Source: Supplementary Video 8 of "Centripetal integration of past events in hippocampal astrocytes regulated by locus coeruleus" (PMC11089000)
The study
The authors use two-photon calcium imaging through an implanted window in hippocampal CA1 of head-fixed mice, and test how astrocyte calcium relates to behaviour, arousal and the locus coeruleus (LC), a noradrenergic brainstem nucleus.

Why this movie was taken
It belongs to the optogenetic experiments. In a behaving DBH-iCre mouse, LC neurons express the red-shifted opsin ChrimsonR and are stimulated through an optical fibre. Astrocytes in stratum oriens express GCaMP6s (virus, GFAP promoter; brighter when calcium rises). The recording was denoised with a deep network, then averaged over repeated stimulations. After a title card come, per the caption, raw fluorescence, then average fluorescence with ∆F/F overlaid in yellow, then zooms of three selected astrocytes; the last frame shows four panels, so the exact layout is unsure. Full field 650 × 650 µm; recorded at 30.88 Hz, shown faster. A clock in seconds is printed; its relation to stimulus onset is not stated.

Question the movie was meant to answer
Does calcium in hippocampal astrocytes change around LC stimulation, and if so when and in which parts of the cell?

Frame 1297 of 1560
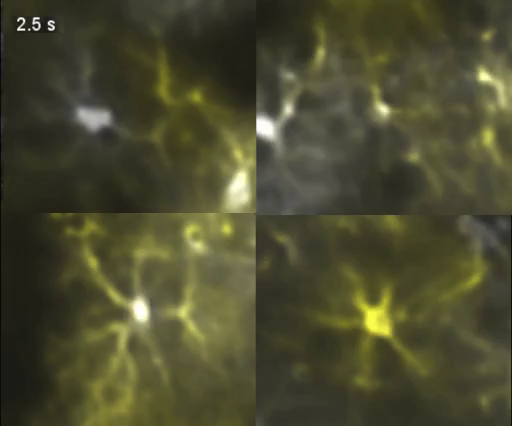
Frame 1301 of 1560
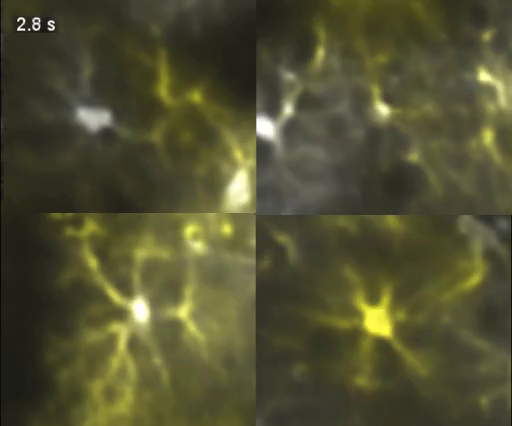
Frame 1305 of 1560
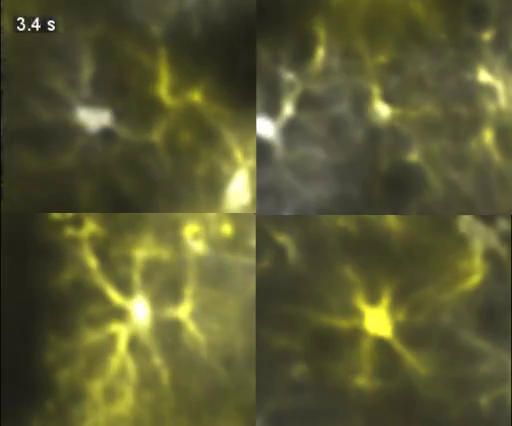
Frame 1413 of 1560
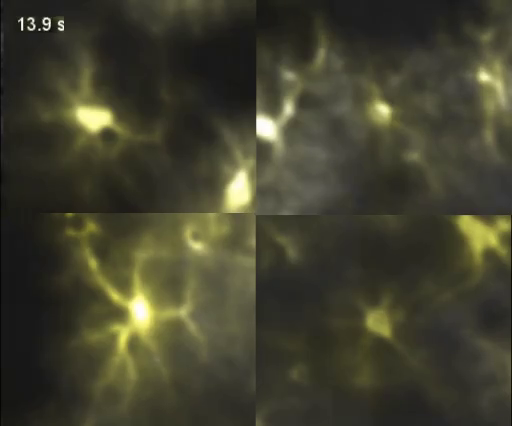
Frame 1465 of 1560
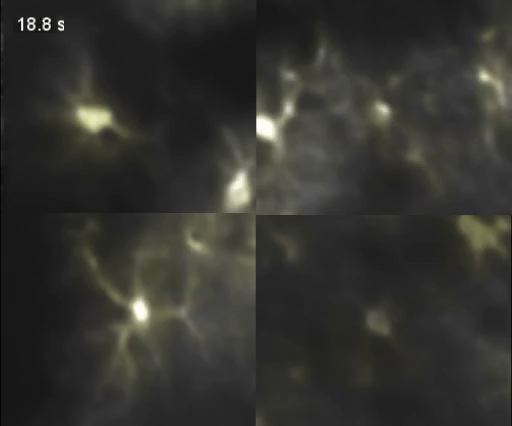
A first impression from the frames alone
Late-responding astrocytes seem stretched in time, not merely delayed. Seen: the star-shaped cell is strong at 2.5 s and faint by 14.5 s. The upper-left soma is grey at 2.5-2.8 s, strong at 5.7-10.1 s, and still clearly active at 14.5 s and weakly at 18.8 s. The dim cell in the dark patch rises early and recovers earliest. Onsets differ by about 1-2 s, but recoveries differ by several seconds, which a pure time shift (my earlier suggestion) does not explain. Inference: a cell-specific time constant, such as calcium buffering by abundant indicator, pump capacity or IP3 turnover, could slow both rise and fall. Averaging trials with different delays could also broaden late cells.

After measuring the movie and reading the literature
Late astrocytes are not consistently stretched in time
After locus coeruleus stimulation in one mouse, parts of the hippocampal astrocyte network differ repeatably in how late they respond and how long they stay active, but responding late says little about lasting longer, and the most striking example is exaggerated by a saturated display.

Activating the locus coeruleus makes astrocytes across the hippocampal field raise their calcium, some promptly and some a second or more late. The first reader saw late cells staying active longer and proposed a slower internal clock. The example cells do differ; the rule does not hold up, though neither does a simple pure delay.

In unsaturated pixels the star-shaped cell is above half height from 2.35 to 11.8 s, the upper-left soma from 3.8 to 16.5 s and the late corner cell from 3.6 to 15.1 s. Both late cells lag the field in 8 of 8 single stimulations and outlast the star in 7 of 8. But the centre of the upper-left soma reaches the display ceiling, inflating its width to almost 20 s. The dim cell recovers first without rising early: it shares the star's onset and is shorter in 8 of 8 trials. Another cell is not late and is longer than the star in 8 of 8.

Results against my reading come first. Late regions are 1.0-1.5 s wider, and latency and width correlate weakly (rho 0.28 in 108 bright spots, 0.31 in 572 grid regions, above a spatial null). Fitting delay and stretch together, 10 of 22 late spots and 56 of 115 late grid regions are stretched by over 5%, while 7 and 25 are compressed. Late grid regions are stretched 0.11 more than early ones; for spots the difference, 0.06, is not distinguishable from zero. Over all regions a pure stretch beats a pure shift more often. A split-half test of stretch was contradictory.

A slow clock should also slow recovery. It does not: fall time is unrelated to latency in all 108 spots and 572 regions (rho -0.09 and -0.08). In another field, latency and width are negatively related in 3 of 3 spontaneous events. Trial averaging is not the cause, because single-trial widths match. Latency and width both repeat between trial halves (0.78-0.91; 0.57-0.78), yet predict each other poorly (0.22-0.30).

The source paper already shows delayed somata, and persistent somata after strong stimulation or high arousal; Fig. 8 tests amplitude, not duration. I found no comparison of latency with duration between cells. What is left is a repeatable local duration in one field of one mouse. Its cause, whether indicator load, pumps, store release, vessel shadow or cell type, is untested.

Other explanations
(a) One slow time constant per cell slowing rise and fall. For: upper-left soma needs stretch 1.26 as well as 0.96 s delay; 10 of 22 late spots stretched; rise latency vs rise time rho 0.70 (partly built in). Against: fall time unrelated to latency in 108 spots and 572 regions. About 15% as a general rule; it may hold for some cells.
(b) Averaging of jittered trials. Against: single-trial widths match the average (rho 0.80-0.89, difference -0.10 to -0.12 s), jitter SD 0.25-0.38 s. A small association remains (jitter vs width rho 0.18-0.23). <5% as the main cause.
(c) Display clipping: explains the widest named somata centres, not the rims; 63 of 171 spots and 218 of 790 regions were dropped for saturation or weak signal, so the brightest cells are untested. About 90% as a contributor to the visual impression.
(d) Abundant indicator. Brightness vs width rho 0.21 (spots), 0.46 (grid), vs rise -0.07 to -0.08; brightness also mixes resting calcium, depth and vessel shadow. Partial rise-width link given brightness and amplitude remains 0.30-0.37, so brightness does not explain it. About 25% as a partial cause of duration.
(e) GCaMP6s saturation at strong peaks: not testable here; amplitude vs width -0.18 (spots), 0.29 (grid). About 20%.
(f) Vessel shadow, blood-volume change or different cell type for the dim patch: it ends below baseline (29.5 to 26.0), but an ordinary region also falls (49.2 to 45.1). About 25%, open.

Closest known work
PMC11089000 (source, opened): nearest. Same experiment; delayed and sometimes persistent somata relative to their own processes. Left over here: repeatable between-region durations and their weak link to latency.
PMC7068654 (opened at passages): resting calcium predicts amplitude and peak of astroglial signals; not latency versus duration.
PMC12204480 (opened at passages): activity duration by compartment, spontaneous, anaesthetised Alzheimer-model mice; no latency coupling seen in those passages.
PMC6981284 and PMC8226001 (openings only): noradrenaline-driven calcium and cAMP time courses; indicator review. Not opened, so not used as tests.

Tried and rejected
Peak-normalised soma centres gave 18-20 s widths from clipping; saturated pixels were removed. My earlier claim that the late fifth is purely delayed (stretch 1.01) used one template and a median; with a template from the regions themselves it is 1.03 and 1.05 with wide spread, so I dropped it. Split-half shift/stretch test: contradictory, inconclusive; fitted shift and stretch trade off within a fit (rho -0.39 to -0.52). Missing fall times could have biased the result: only 1 of 108 and 0 of 572 were missing. Dark regions excluded: rise-width still 0.28 and 0.37. Not possible here: lower-affinity or sparse indicator, expression marker, raw data. Limits: one mouse and field for stimulation, 8-bit compressed denoised video, 0.97 s sampling in Video 7, correlated neighbouring regions.

